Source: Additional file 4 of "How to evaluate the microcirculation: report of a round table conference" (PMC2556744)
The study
A panel of specialists agreed on how to record and score videos of the smallest blood vessels in patients, using hand-held microscopes (OPS or SDF imaging). Scores cover vessel density, the proportion of vessels with flow, and the type of flow in each image quadrant (absent, intermittent, sluggish or normal).

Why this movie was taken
It is one of four example clips, from a healthy volunteer or patients with severe sepsis, scored by the proposed method. This one is from a patient with severe sepsis. Single greyscale panel, no dye: green light is absorbed by haemoglobin, so red blood cells look dark; vessel walls are not seen. Vessels under 20 µm are called small (mostly capillaries), wider ones large (mostly venules). The site is probably under the tongue, the paper's main focus, but is not stated for this clip. Device, frame interval and scale are not stated either; the paper gives PAL image sizes of 0.98 × 0.73 mm (SDF) or 1.54 × 1.15 mm (OPS). No clock or scale bar is visible in the first and last frames.

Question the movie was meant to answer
In which small and large vessels is blood flow continuous, intermittent or absent, and does the predominant flow differ between the four quadrants?

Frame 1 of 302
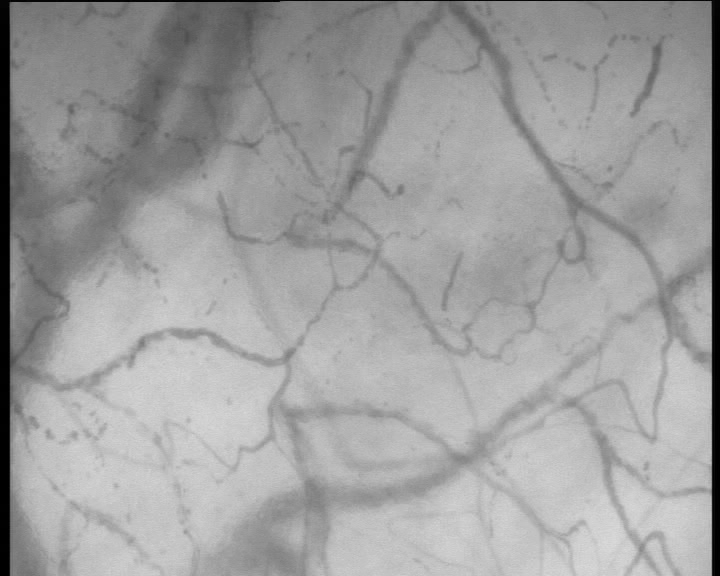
This is the microvascular bed of a patient with severe sepsis, probably just under the tongue mucosa. Haemoglobin in the red cells makes the contrast, so each dark line is a column of blood rather than a vessel wall, and a capillary holding only plasma would be invisible. Normally arterioles feed capillaries, where red cells pass nearly in single file and release oxygen to nearby tissue, and venules collect the blood. In sepsis, other work shows that capillaries stop or flow intermittently beside perfused ones, with endothelial dysfunction, stiff red cells, adherent leukocytes and microthrombi as proposed causes. The recording tests which vessels here still carry flow.

The larger vessels, mostly venules, are filled with unbroken red-cell columns, including the branching vessels on the right and the winding one in the close-up; broad, blurred trunks lie deeper. Many small vessels are filled unevenly. Some contain only rows of separate red cells or short clusters, notably at upper right and lower left, and a few dark segments end abruptly with no visible continuation. These gaps suggest sparse or stalled red cells, but plasma gaps in moving blood, or vessels leaving the focal plane, would look the same. One frame cannot show flow; whether these cells shift will decide.

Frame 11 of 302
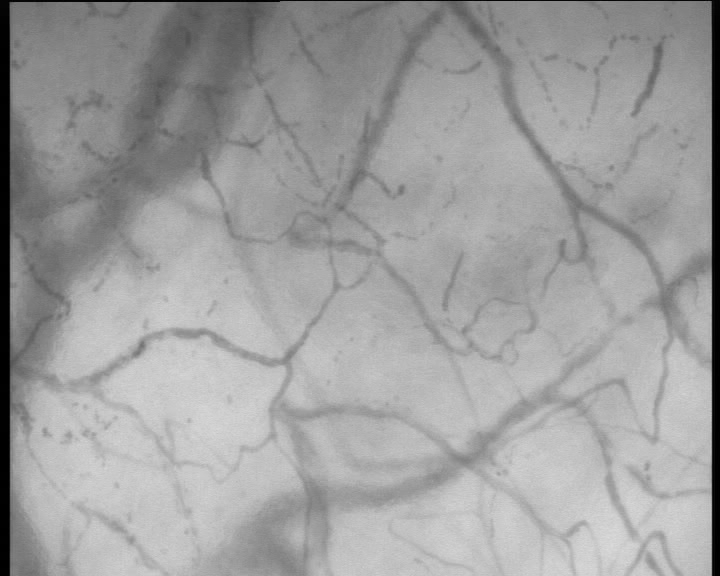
Stopped and perfused small vessels now lie side by side in this bed, as expected in septic microcirculation. At upper right, the short, dense red-cell column and the beaded rows beside it keep almost the same pattern, as does the isolated column near the central capillary network. These cells are stalled or barely creeping; a plasma gap in moving blood would have travelled. Most lower-left clusters also hold their places.

Elsewhere, blood moves. Left of centre, the end of a red-cell column creeps toward the deep trunk. In the lower-right side branch, a cell-poor gap opens, then a column refills it from the edge of the field toward the junction, consistent with drainage into the larger vessel. The capillary loop below the right venule loses part of its column, while a central feeder changes from beaded to continuous. Cell delivery is therefore uneven, probably from varying inflow and resistance. The larger vessels mostly stay filled, but uniform columns hide their speed.

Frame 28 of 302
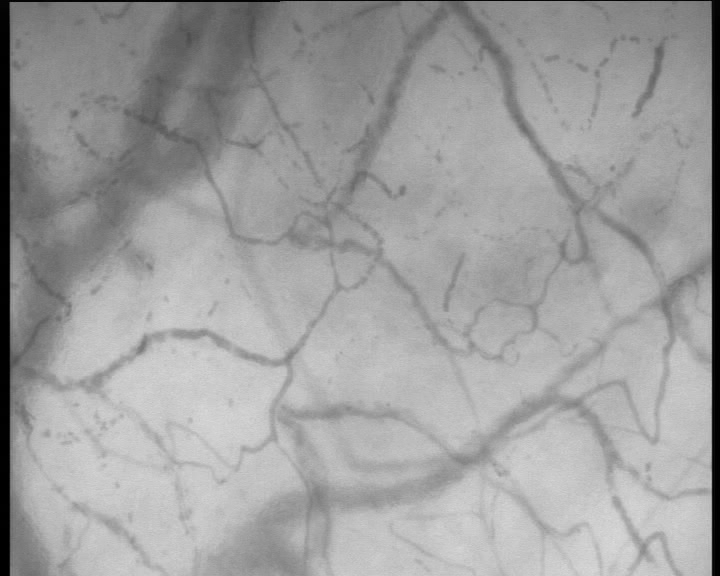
Flow in this bed is now clearly split by speed. Left of centre, the creeping red-cell column advances steadily away from the central network, filling a path that held few or no visible cells. It passes across the deep trunk rather than ending there, so this is probably a superficial capillary crossing over it, not a tributary. A front this slow suggests a small pressure difference or high resistance downstream.

In the lower-right branches, cell-poor gaps open and refill within a few frames, and similar gaps briefly break the zigzag vessel at right and the vessel joining the lower trunks. Blood there is moving, but red cells arrive in uneven trains, perhaps because upstream branches deliver plasma and cells unequally. The capillary loop below the right venule has refilled, so its earlier loss was intermittent supply.

The dense column and much of the beaded row at upper right, and the isolated central column, remain stalled. Slow, intermittent and stopped vessels thus coexist within short distances.

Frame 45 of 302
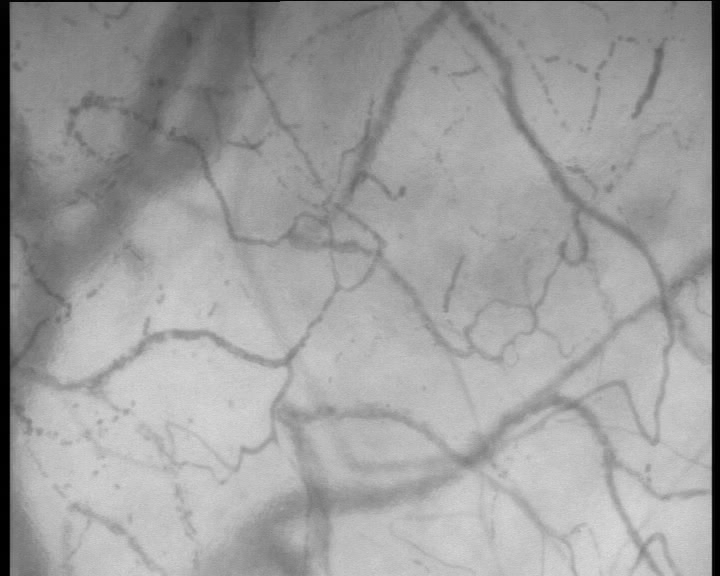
The creeping red-cell train left of centre has crossed the deep trunk and entered a capillary loop beyond it, which now shows as a beaded ring. Its trailing part has broken into separate cells, so this path is perfused, but sluggishly and in packets. In the lower left, clusters I had called mostly stationary have since lined up into longer rows, so many of those cells are creeping. A short cell row buds from the left winding vessel and moves away from it into a capillary above, so this vessel supplies that capillary rather than draining it.

The fine network below the right venule briefly loses cells in its feeder, then refills within a few frames. Recurrent cell-poor breaks in the oblique venule to its lower right suggest uneven inflow reaches even collecting vessels. In the lower-right side branch, pale bodies creep along the wall over thirty times slower than the red-cell gaps passing them. They are probably rolling leukocytes, which appear as slow, pale defects at the edge of the red-cell column and are more numerous in septic shock (PMC6164176).

The dense upper-right column and isolated central column have still not moved, while beads near the upper right have shifted. Stasis therefore persists beside creeping flow, favouring local obstruction or lack of driving pressure over uniform slowing.

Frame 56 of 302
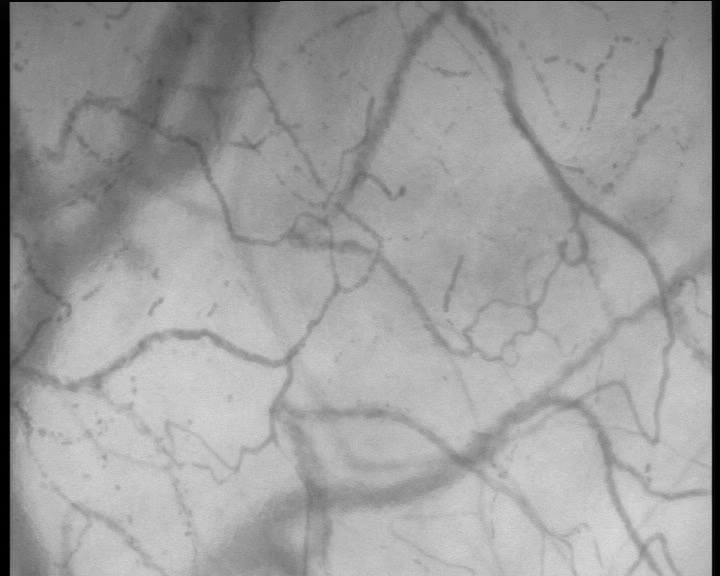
The creeping capillary left of centre now carries a sustained supply of red cells. The beads that crossed the deep trunk have been followed by a nearly continuous column, which fills the upper and outer limb of the loop and extends past it, while the opposite limb keeps only sparse cells. Red cells therefore seem to favour one branch, as known from other capillary forks, where the faster branch draws a disproportionate share.

In the lower left, several broken rows have joined into longer lines, so slow delivery continues there too. The loop below the right venule again loses part of its column, and one limb of the central triangular network briefly breaks into beads, then largely refills: intermittent supply, not lasting closure.

The dense upper-right column and the isolated central column are still fixed. Recovery of cell supply in other small vessels without their movement further supports local obstruction or a missing pressure gradient, though the frames cannot distinguish these.

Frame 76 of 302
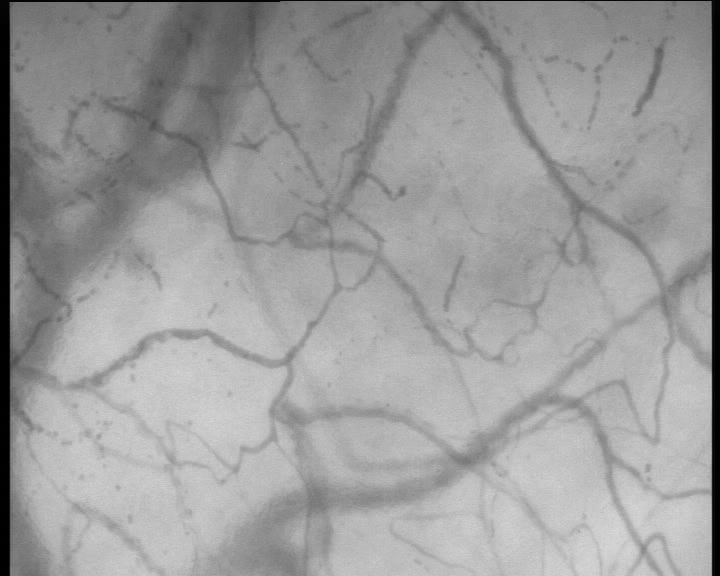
The creeping capillary left of centre is still perfused, but its supply is pulsed: the column that filled the loop has moved on, leaving scattered cells. A second column has meanwhile advanced slowly over the deep trunk toward that loop. My earlier "sustained supply" was therefore too strong; plasma-rich stretches alternate with packed red cells, probably because an upstream branch receives few cells at times.

The slowest cells now show a pulse. Beads in the less-filled limb of that loop, in the arch between the upper large vessels, in the lower-left rows and in the upper-right beaded rows rock to and fro together about every 14 frames, too regularly for random supply. This is probably the heartbeat, so these near-stopped capillaries still communicate with the pulsing circulation.

The connection between the small loop below the right venule and the fine network thins, refills, then loses its upper column again. The zigzag vessel's brief break crosses it within two or three frames, so that vessel flows fast and carries an occasional plasma gap rather than stopping.

The dense upper-right column and isolated central column remain fixed and do not even rock, which favours a local block, or cells outside any perfused path, over simple loss of driving pressure.

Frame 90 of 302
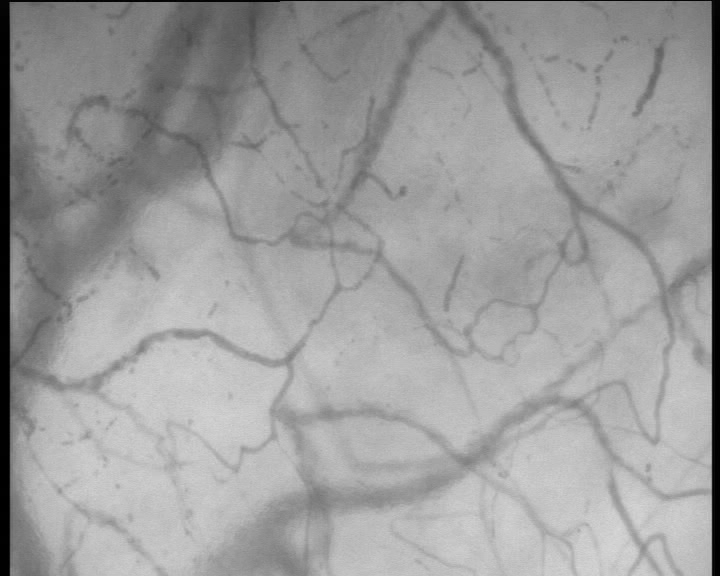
Even the collecting venules now receive red cells in bursts, and the plasma-rich gaps show which way they drain. In the oblique venule, the end of a packed column passes from the crossing with the right venule toward the lower trunk, leaving a pale, patchy stretch behind it. In the descending lower-right branch, a gap moves up to the fork within a few frames, supporting drainage into the same trunk. The zigzag vessel also empties briefly at its upper end and refills.

Left of centre, the second red-cell column has crossed the deep trunk and rounded the capillary loop by the same limb as the first, while the opposite limb keeps sparse cells. This repeat supports a stable preference at the fork, with pulsed supply from upstream. The feeder below the right venule is continuous again, but one lower-left capillary segment has lost its cells.

The dense upper-right column and the isolated central column remain stalled, so their stasis outlasts these bursts. The beaded rows beside the dense column are not quite stopped: they rock with the pulse and drift very slowly along.

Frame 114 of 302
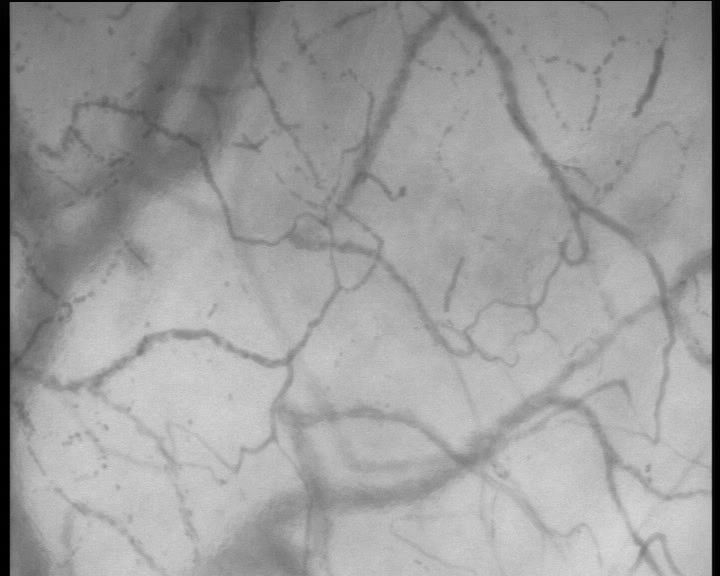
The zigzag vessel drains upward into the right vessel, which behaves as a collecting venule. A series of cell-poor gaps now runs through them, about one every three to five frames. Each enters the limb next to the lower trunk, passes the lower bend one frame later, reaches the right vessel by the next, then climbs toward the upper apex. The gaps cross the zigzag many times faster than cells move in the creeping capillary left of centre, so flow here is fast and continuous, and the breaks are plasma-rich stretches. Pale bodies along the right vessel's wall crawl in the same upward direction far more slowly than the blood, as rolling leukocytes would.

Left of centre, the second red-cell column has rounded the loop and entered a winding continuation beyond it, while the opposite limb still carries only separate cells. The same fork preference has now persisted through two pulses.

The fine central network has lost cells from its small terminal ring, and the oblique venule again carries a patchy column. In the lower left, one beaded row has lengthened, consistent with sluggish delivery. The dense upper-right column and isolated central column remain fixed, so stasis continues beside pulsed perfusion.

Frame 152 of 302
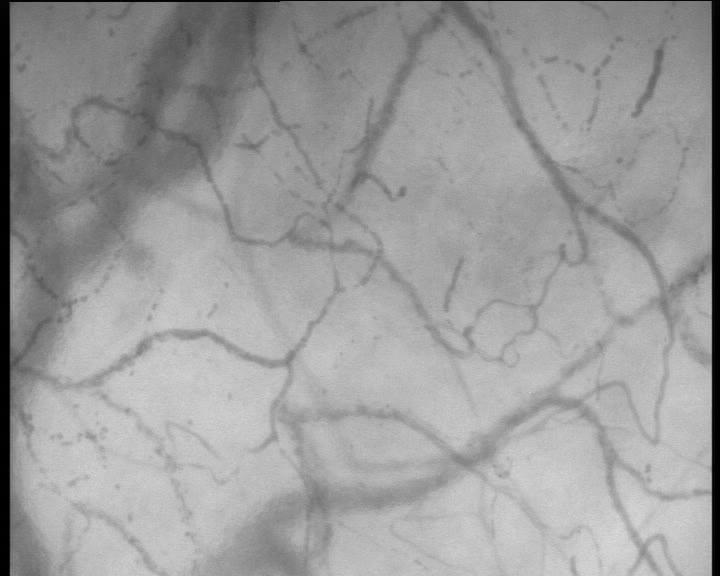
Larger vessels still receive red cells in trains, while the fixed columns beside them stay stopped. The oblique venule carries a pale, patchy column for most of this interval; then the front of a dense new column advances from its crossing with the right vessel toward the lower trunk, repeating the earlier drainage direction. Gaps keep crossing the zigzag vessel and climbing the right vessel, where one passes the side-branch junction near frame 140. Slower pale bodies line this vessel's wall and crawl the same way, consistent with many rolling leukocytes.

In the fine network, a gap starts near the terminal ring at frame 136 and reaches the small loop three frames later, so cells run from network to loop and on to the right vessel. From about frame 144 the loop's upper limb is cell-free: its red-cell column ends bluntly there while the other limb keeps flowing, and the single-file capillary leaving this limb thins. A brief plug, perhaps a stiff cell, would do this.

Left of centre, the creeping capillary stays nearly continuous, with the same limb preferred. The beaded arch between the upper large vessels loses many cells, and one limb of the central triangle breaks into beads. The dense upper-right and isolated central columns remain fixed, so flow stays heterogeneous rather than recovering uniformly.

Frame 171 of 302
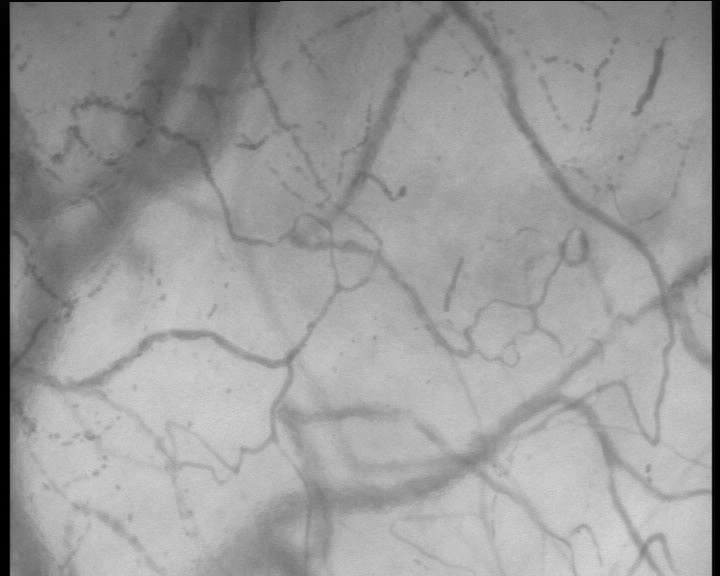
The fine central network drains two ways from a supply near its terminal ring. A large cell-poor gap crosses the ring at about frame 161, then splits: one part climbs the side connection to the small loop and out through its side branch to the right vessel, with cells refilling behind it, while the other turns back along the network's upper arm toward the central diagonal. The diagonal itself carries cells away from this network toward the centre, so it drains the network rather than feeding it. A tributary joining the right vessel fits that vessel's role as a collecting venule.

The small loop now shows as a complete ring, because its upper limb, blind since about frame 144, reopens near frame 169. A packed row enters the single-file capillary from that limb at the same moment, and a capillary loop across the right vessel, whose cells had been drifting backward, resumes its former direction. One brief obstruction or pressure shift could therefore have affected several neighbours.

Delivery elsewhere stays pulsed. The creeping column left of centre breaks up around its loop, whose less-filled limb gains some cells. A lower-left capillary reconnects to the winding vessel's branch, the central triangle refills, and the arched vessel above the lower trunk develops a gap. The dense upper-right and isolated central columns remain stalled.

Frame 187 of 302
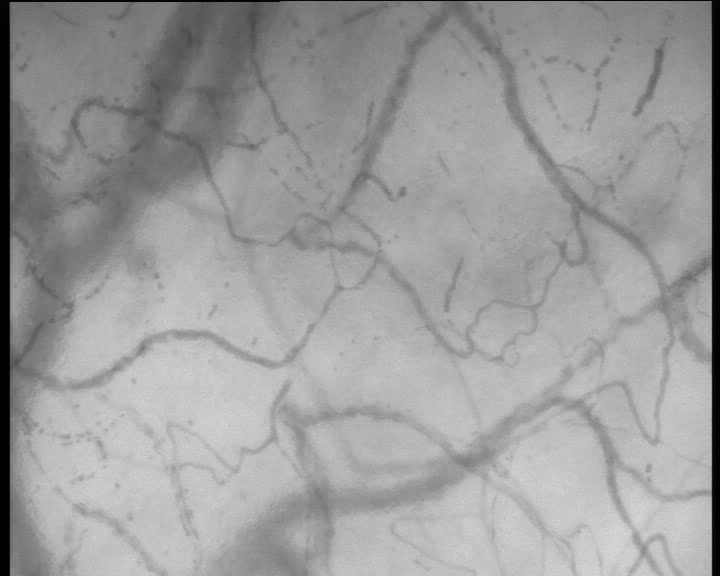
The fine central network keeps draining toward the right vessel. The side branch that was nearly empty at frame 171 fills from the small loop soon afterwards, breaks briefly, then reconnects, as expected if cells follow the earlier gap downstream. Meanwhile the network's short spur loses its visible cells, so delivery is uneven even among its branches.

Collecting vessels still receive cells in trains. The oblique venule fills with a denser column and then turns patchy again, the zigzag's descending limb breaks and refills within a few frames, and the arched vessel above the lower trunk regains its column. A new gap now separates the left winding vessel's fork from its lower branch, with the central triangle's stem also thinning, so a cell-poor stretch is probably passing through.

Left of centre, a third packed column fills the loop's favoured limb and continuation, while the opposite limb loses cells. The dense upper-right column and the isolated central column remain stalled; the beaded rows between the right vessel and the dense column only rock and inch along.

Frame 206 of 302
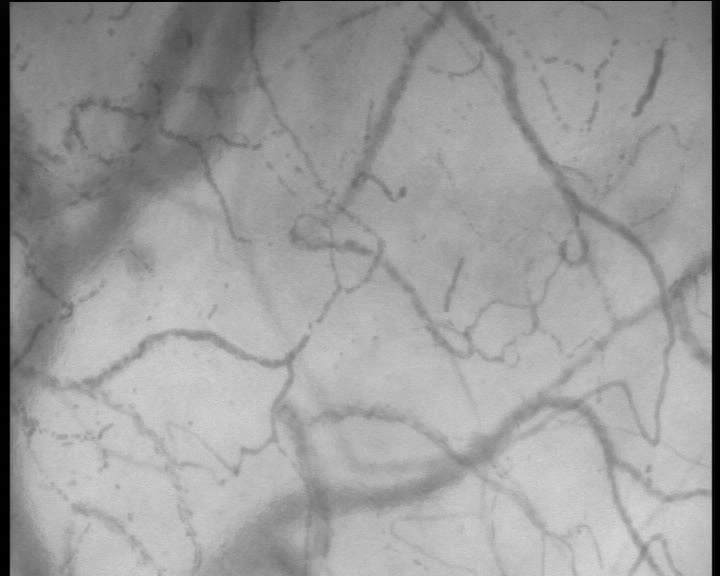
The central path is now seen filling in one direction. The gap noted below the left winding vessel's fork closes first; the front of a packed red-cell column then climbs past the fork and up the stem, reaching the central triangle within about ten frames while the triangle's limbs turn beaded and then refill. Blood therefore runs from the lower branch to the triangle, and both limbs carry it on toward the central network, where it meets the flow arriving along the diagonal. The lower branch also sends blood outward along the left winding vessel, so it acts as a supply to both. The stem breaks into beads again by the end, so this delivery too is a pulse.

Left of centre, the third column's tail has left the central network, emptying the upstream capillary; around the loop, the column disperses into beads and the less-filled limb regains cells. In the lower left, a long beaded row appears beside the winding vessel as that vessel's outer end thins, perhaps from changing distribution at a fork. A small curved vessel near the upper apex also gains cells.

The dense upper-right column and the isolated central column remain stalled, while the beaded rows nearby still only inch along.

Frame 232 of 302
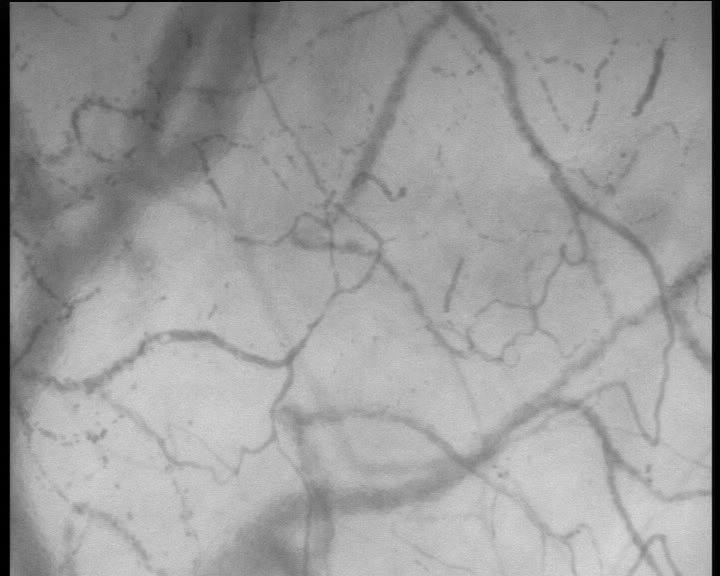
The capillary left of centre is receiving its next delivery as short packets. The old column's tail clears out toward the deep trunk, then a new one leaves the central network, follows the same path and breaks away from its source. Another column has just entered behind it. Flow here is therefore sluggish, and the gaps reflect uneven cell supply at the entrance, not closure of the capillary. Around the loop, cells now occupy both limbs, but those in the less-filled limb mostly rock in place and drift slowly, so the fork still sends most of its flow through the other limb.

In the lower left, red cells fill the gap between the beaded side row and the kinked branch, making a continuous path that carries cells away from the kinked branch, while the neighbouring descending row loses most of its cells. Cell traffic has probably shifted between these branches. A thin vessel below the fork also gains cells, and the stem to the triangle fills again.

The small vessel near the upper apex has thinned to beads. The dense upper-right and isolated central columns remain stalled despite these nearby deliveries.

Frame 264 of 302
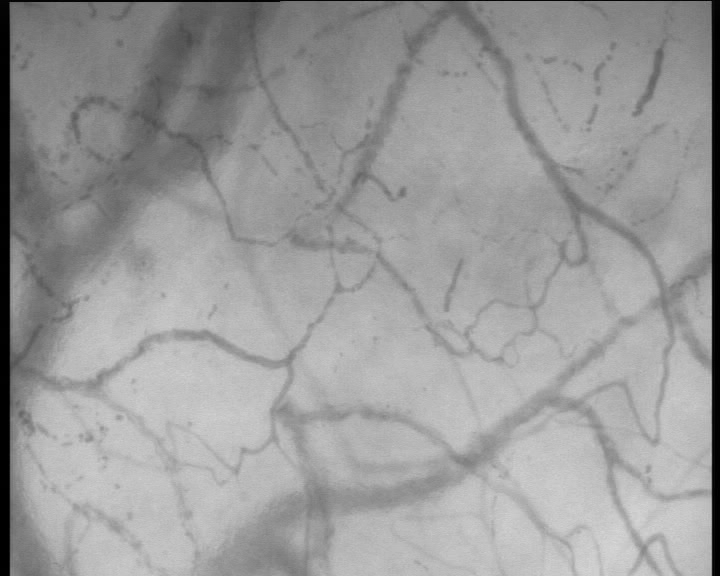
The slow capillary left of centre is being refilled. The packets seen entering at frame 232 have been succeeded by one nearly continuous red-cell column, stretching from the central network over the deep trunk to the loop, where cells still occupy both limbs. Its feeding arch has meanwhile thinned to beads, so this delivery may already be ending.

The small loop below the right vessel has lost and regained its upper limb again. Its column ended bluntly until about frame 249, the single-file capillary fed from it emptied, and both then refilled, repeating the earlier closure. This brief stop in a small vessel differs from the moving gaps elsewhere.

The stem to the central triangle carries another, faster pulse. It breaks into beads, a packed front reappears just above the fork, and within a few frames the stem and lower triangle limb have refilled, supporting flow toward the triangle. In the lower left, the descending row regains cells as the kinked branch pales, so the traffic shift I noted at frame 232 was temporary. A fine branching capillary beside the upper left large vessel also becomes visible as cells enter it.

The dense upper-right and isolated central columns remain fixed, so persistent stasis coexists with repeatedly renewed supply.

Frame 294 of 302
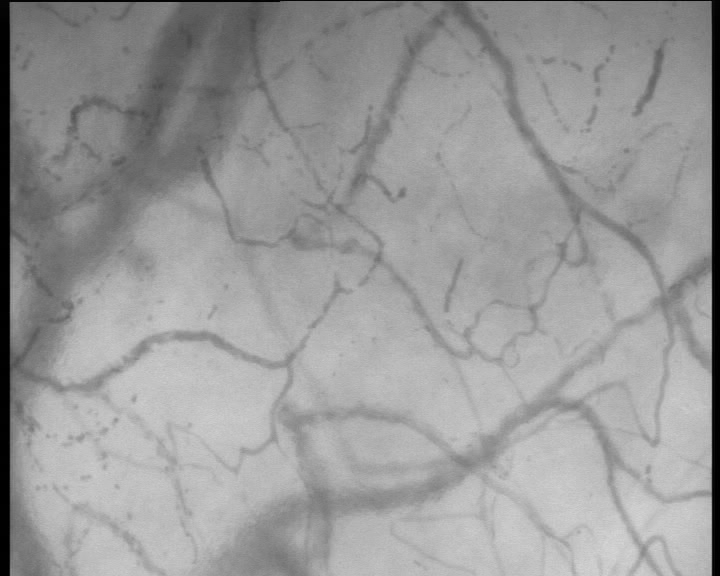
The slow capillary left of centre completes another delivery cycle. As the beaded feeder suggested at frame 264, the old column ends: its tail withdraws toward the deep trunk and leaves a cell-free stretch. A new packed front enters from the central network, rounds the bend and reaches the trunk by the end. The earlier packet now packs the loop's outer limb while the opposite limb keeps scattered cells. The path stays open, so uneven cell supply at its entrance is still the likeliest cause of the pulses.

The outer part of the left winding vessel turns patchy, then refills. The stem to the triangle fills and breaks into beads again, and one triangle limb loses its visible cells. A fine capillary between the two upper large vessels gains a thin row of cells, so at least some invisible capillaries are plasma-filled rather than absent.

The dense upper-right and isolated central columns have not moved. Stopped, sluggish and intermittent small vessels thus persist beside larger vessels that stay mostly filled.

